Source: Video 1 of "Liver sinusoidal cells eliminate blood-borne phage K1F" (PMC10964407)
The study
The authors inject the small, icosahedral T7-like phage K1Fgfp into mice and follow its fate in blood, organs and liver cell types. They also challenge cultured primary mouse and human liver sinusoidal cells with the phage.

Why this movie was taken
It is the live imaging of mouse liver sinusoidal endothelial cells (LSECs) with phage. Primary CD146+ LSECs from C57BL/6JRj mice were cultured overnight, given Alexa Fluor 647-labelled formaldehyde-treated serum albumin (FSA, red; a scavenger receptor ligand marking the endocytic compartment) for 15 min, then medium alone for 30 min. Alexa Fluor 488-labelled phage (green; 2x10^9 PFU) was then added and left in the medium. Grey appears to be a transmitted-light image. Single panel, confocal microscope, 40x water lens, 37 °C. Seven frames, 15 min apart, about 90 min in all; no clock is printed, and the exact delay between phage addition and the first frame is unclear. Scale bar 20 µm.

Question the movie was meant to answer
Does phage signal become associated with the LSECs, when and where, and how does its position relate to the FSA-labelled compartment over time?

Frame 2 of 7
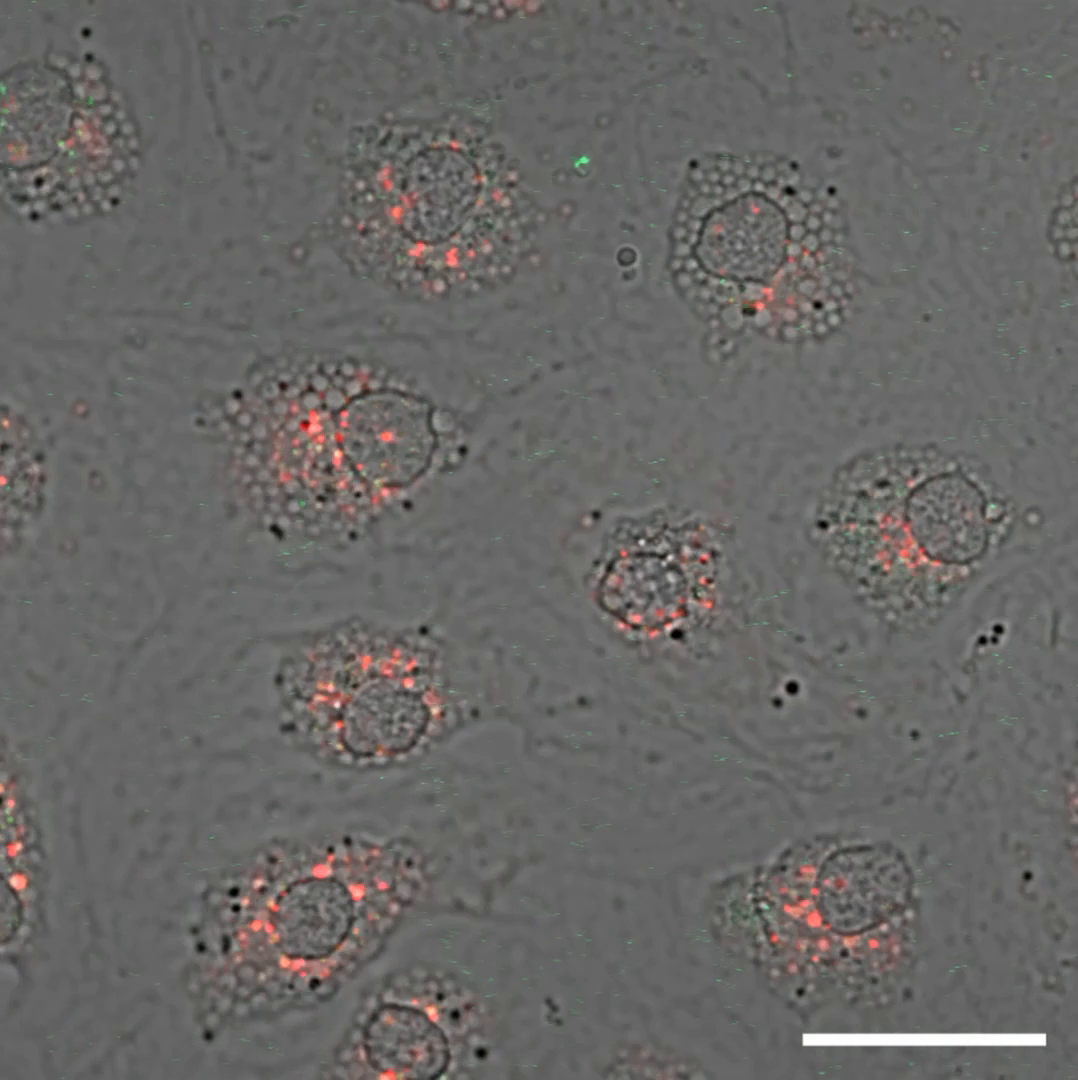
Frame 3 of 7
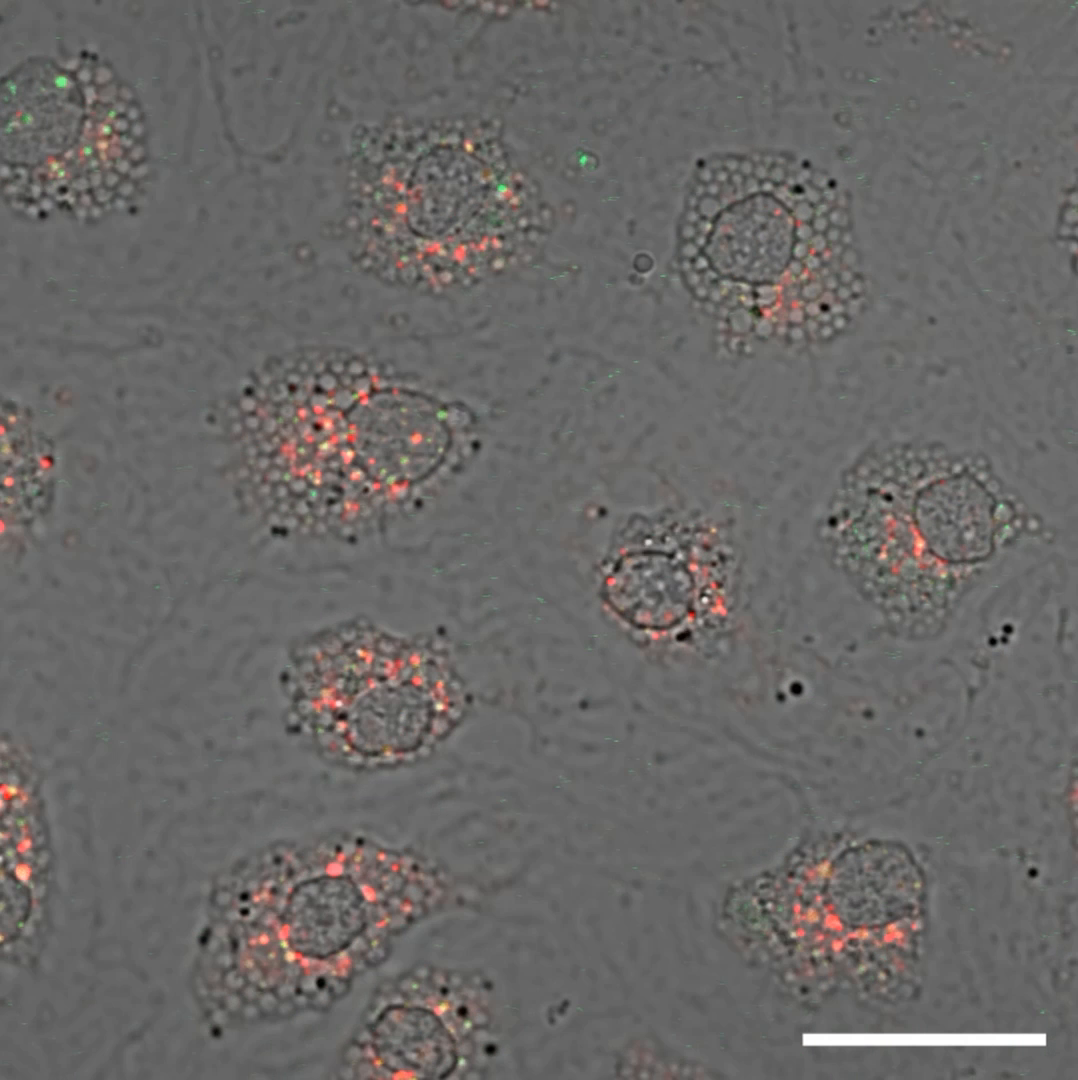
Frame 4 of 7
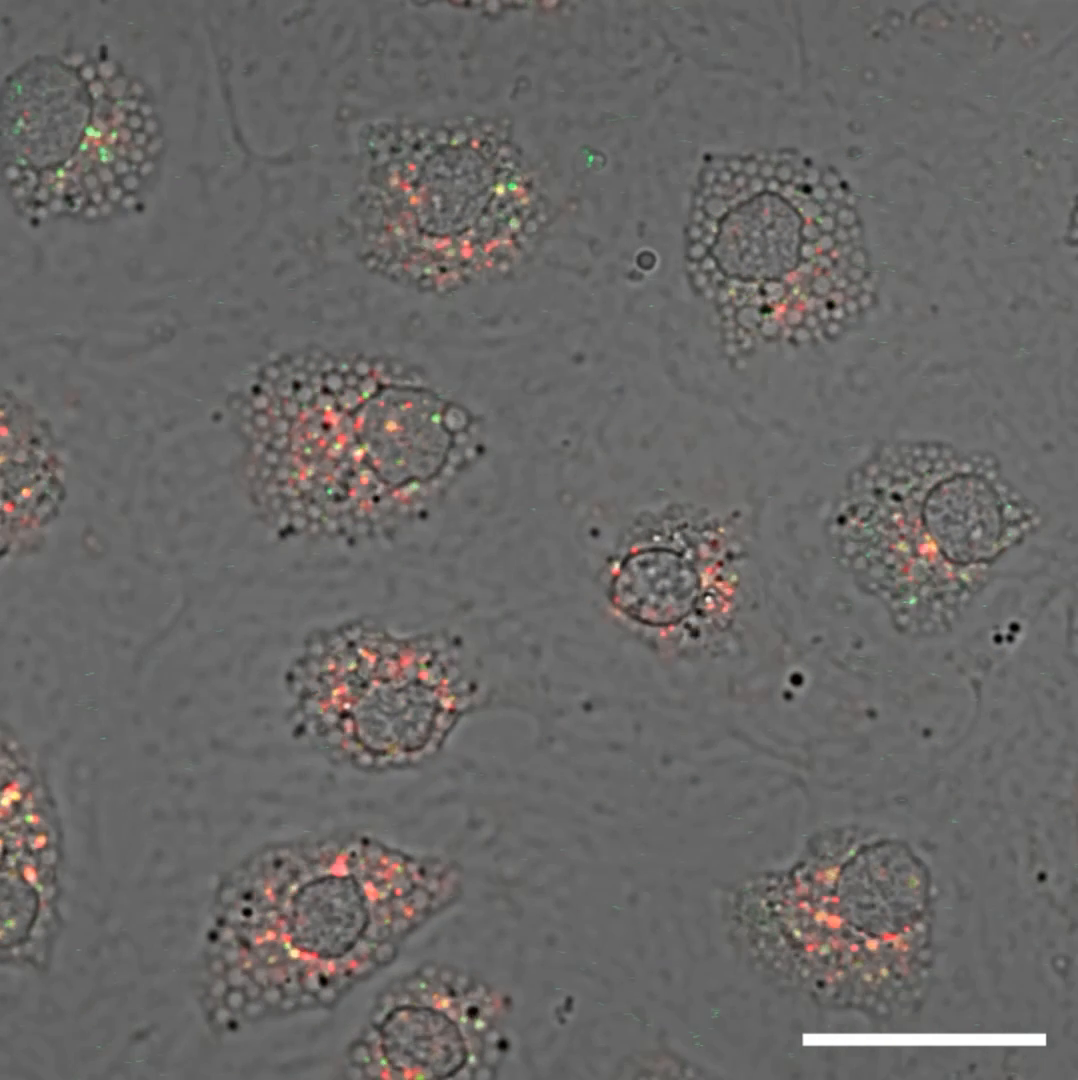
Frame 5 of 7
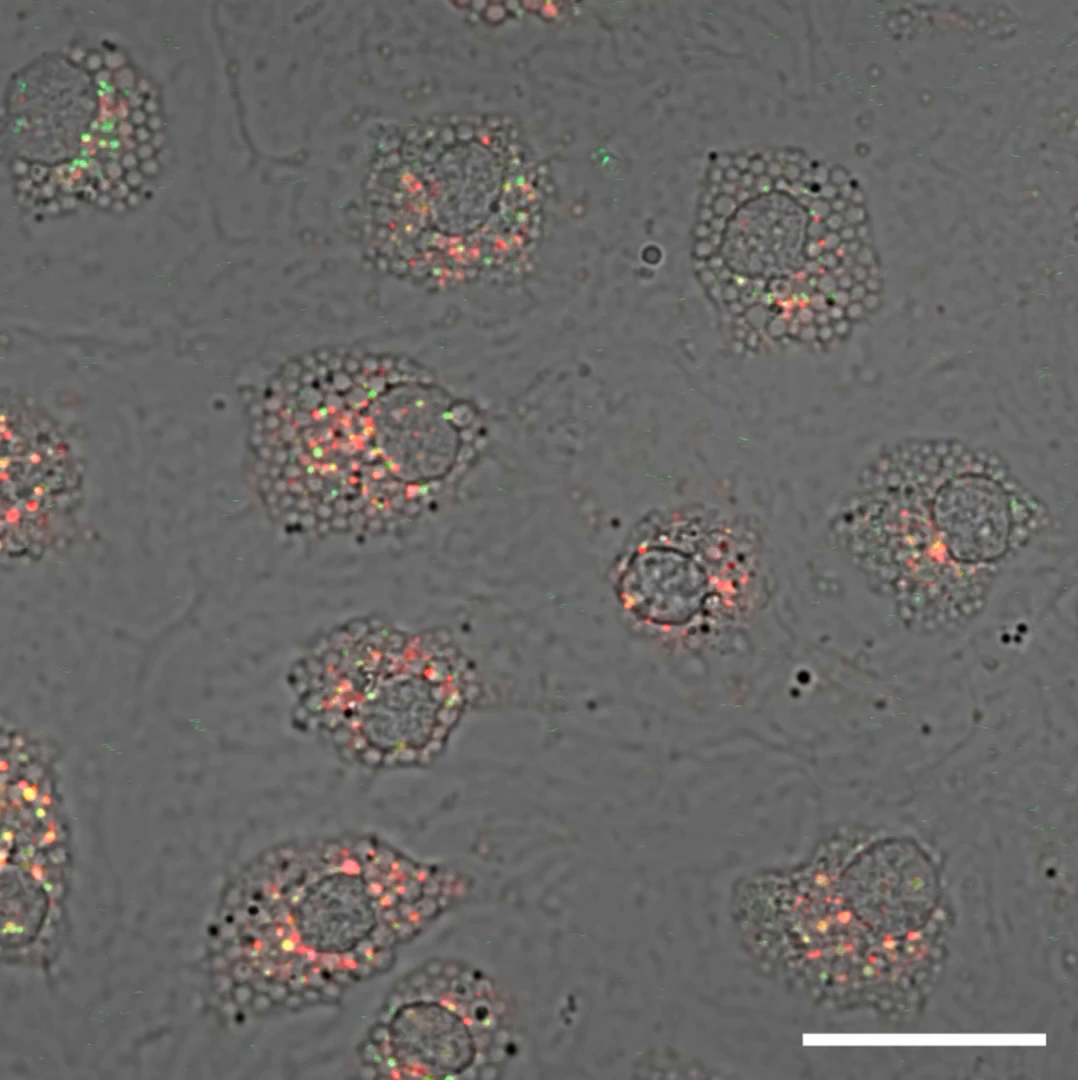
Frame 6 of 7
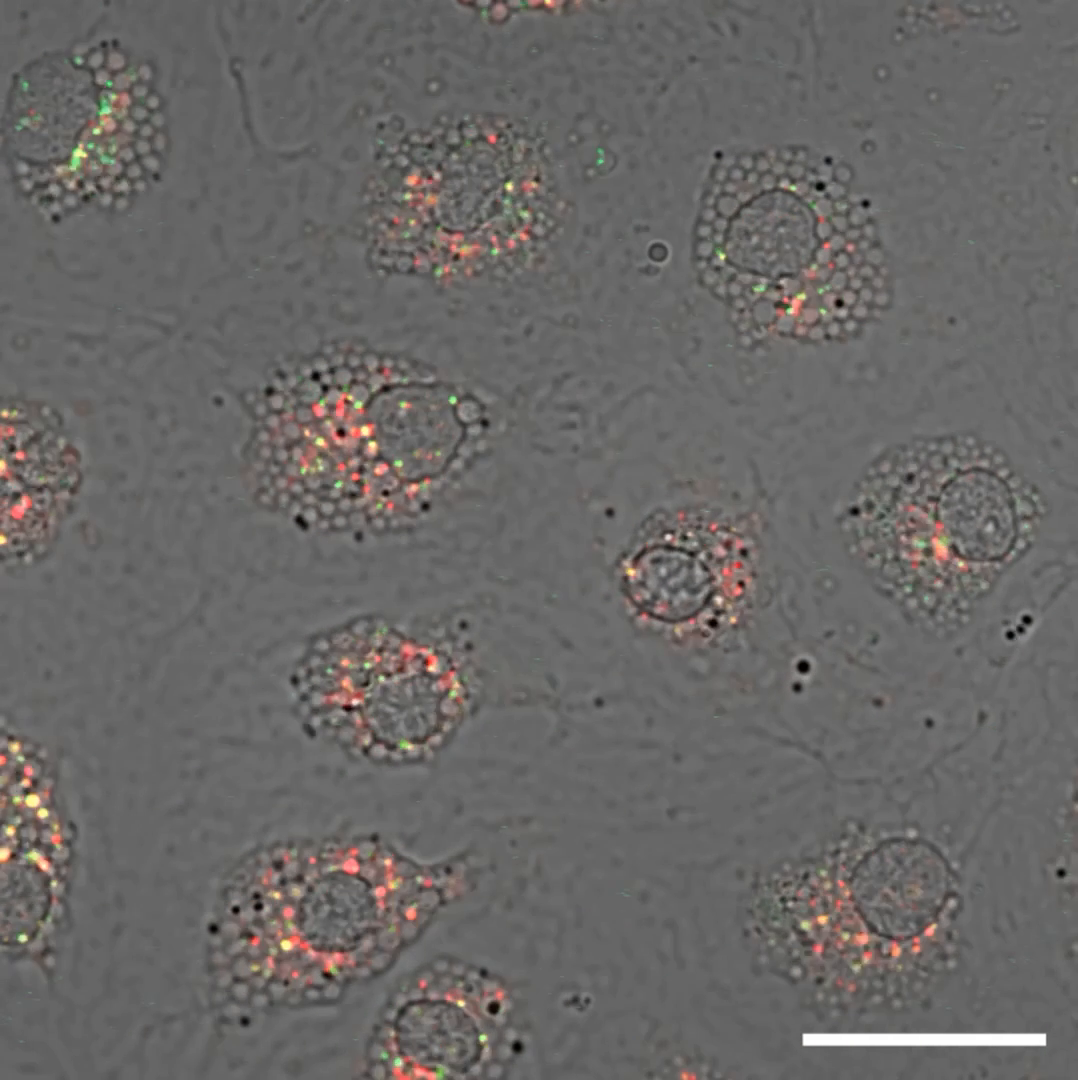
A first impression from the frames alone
A cell's FSA load does not predict its phage load, and the two extremes run in opposite directions. Seen: the compact central cell keeps plentiful FSA but gains almost no phage. The upper-left cell has dim FSA but builds one of the heaviest phage loads. If both cargoes used the same capture machinery, their loads should rise together. Inference: phage may enter partly through a receptor or route different from the stabilin route used by FSA. The cells could also come from different sinusoidal zones or be different cell types, because LSECs are known to differ along the sinusoid. Few cells are in view and only one plane was imaged, so this is a hypothesis.

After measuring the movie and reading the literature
Two cells with mismatched albumin and phage loads
Among 12 cultured mouse liver vessel-lining cells, one that had taken up albumin gained almost no phage and one poor in albumin gained a lot, but 12 cells are too few to say whether the two loads are linked, and why these two differ is untested.

What could not be tested comes first: no stabilin block, cell-type marker, viability dye, z-stack or simultaneous pulse exists for this field. The cause of any mismatch is therefore inference.

The two exceptions themselves are real, one cell each of 12. The compact central cell holds average FSA (sixth of 12 at the last frame) but the least phage, 0.22 against 1.03 for the next lowest. The upper-left cell starts with the least FSA and ends with the second-highest phage density, 4.63. Four threshold settings agree, cell-free areas are near zero from frame 2, and the authors' green-only panels show the same two cells. The central cell is not phage-free: about five weak spots, some bright and yellow at frames 4-6.

The general claim that FSA does not predict phage cannot be settled, and the measurements disagree. Per cell area, rho over 12 cells is 0.15-0.36 and the interval runs from about -0.4 to 0.88. A median split is concordant in 6 of 12, which is chance. But the other ten cells reach 0.42-0.70 depending on the FSA frame used, and whole-cell totals in the eight uncropped cells, central cell included, reach 0.74-0.76, possibly because big cells hold more of both.

Nor can the movie show separate entry routes. FSA was pulsed and chased before phage, so the loads report different times. The central cell looks different, lacking its neighbours' clear vacuoles, and may have slowed after its FSA meal; yet its vesicles still rearrange, so it is not simply dead. The upper-left cell fits the paper's account of Kupffer cells, low FSA with phage, but it is vacuolated like its neighbours, contains FSA, and is cut by the frame; its low overlap of phage with FSA is shared by three other cells. Separate ordinary causes remain my best guess, about 50%.

In the human movie one of seven cell boxes has FSA and almost no phage, but none shows the opposite extreme; the FSA-brightest cells gain most phage.

The source calls uptake 'uniform throughout the culture', while the central cell in its Fig 5A is an uncommented exception. Fig S4 could be read only as a legend. The receptor idea is already in print: excess FSA did not inhibit T4 binding to rat cells, and stabilins were judged probably not involved; virus-like particles behaved similarly in mice. What is left is a two-cell mismatch for K1F, a small new case of known heterogeneity.

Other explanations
1. Partly different receptors that vary independently between LSECs: about 25%. For: excess FSA did not inhibit binding of T4 phage by rat LSECs or clearance of BK/JC VLPs; 6 of 12 concordance here is chance; one FSA-positive, phage-negative human cell. Against: whole-cell totals correlate positively in 8 uncropped cells (0.74-0.76), though cell size could do this. Untested here.
2. Single plane or edge cropping: about 15%, mostly as contributor. For: one plane; the upper-left cell is cut by the edge and its thresholded FSA rises without new FSA. Against: both cargoes are read in the same plane and the ratios of the two cells differ about 50-fold.
3. Sinusoidal zonation: about 5%. For: LSEC markers and genes are zonated, shown chiefly in human liver. Against: position is lost on isolation and no markers were used.
4. Bleed-through, noise or display: under 5%. Red-to-green bleed at frame 1 is about 3 grey levels; the authors' green-only panels show the same two cells as bright and nearly dark.

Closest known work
Nearest: PMC6972739 (opened). Same assay design, FSA-AF647-pulsed rat LSECs plus GFP-T4 phage. Excess FSA did not inhibit binding; authors judge stabilins probably not involved in T4 internalisation. Differs: rat, T4, bulk biochemistry. What is left as new: only that 1 FSA-loaded cell of 12 is almost phage-free and 1 FSA-poor cell is phage-rich, for K1F in mouse LSEC culture.
PMC4222947 (opened): FSA did not alter BK/JC VLP clearance but impaired degradation; shared compartment, probably different receptors. Differs: in vivo, mammalian VLPs.
PMC10964407 (source, opened): KCs FSA-low and phage-positive.
PMC8542980 (opened): viral receptors of LSECs unidentified; zonation.
PMC11494038 (opened): mouse LSEC endocytic capacity reduced at 48 h in culture; population averages.
PMC9131125 (not opened; abstract opening): cell-to-cell variability in internalisation in general.

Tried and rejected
Spot counts in a check (peak_local_max) were faulty, zero in cells with obvious spots; redone with a maximum filter in a check. 'Central cell is dead' is not supported. Bleed-through and background rejected. My first wording, that most other cells take up the two in step, was dropped: the median split gives 6 of 12, and the per-area correlation of the 10 is post hoc and weak with frame-1 FSA. The 12-cell null is not evidence of no link either. Phage spots lying on FSA at frame 7 in the upper-left cell (7 of 24) are not distinctive: cells B 7/22, C 5/18 and F 3/11 are similar, against D 19/31 and G 10/15, so low overlap is not used as evidence of a macrophage. Boxes H and J overlap slightly.

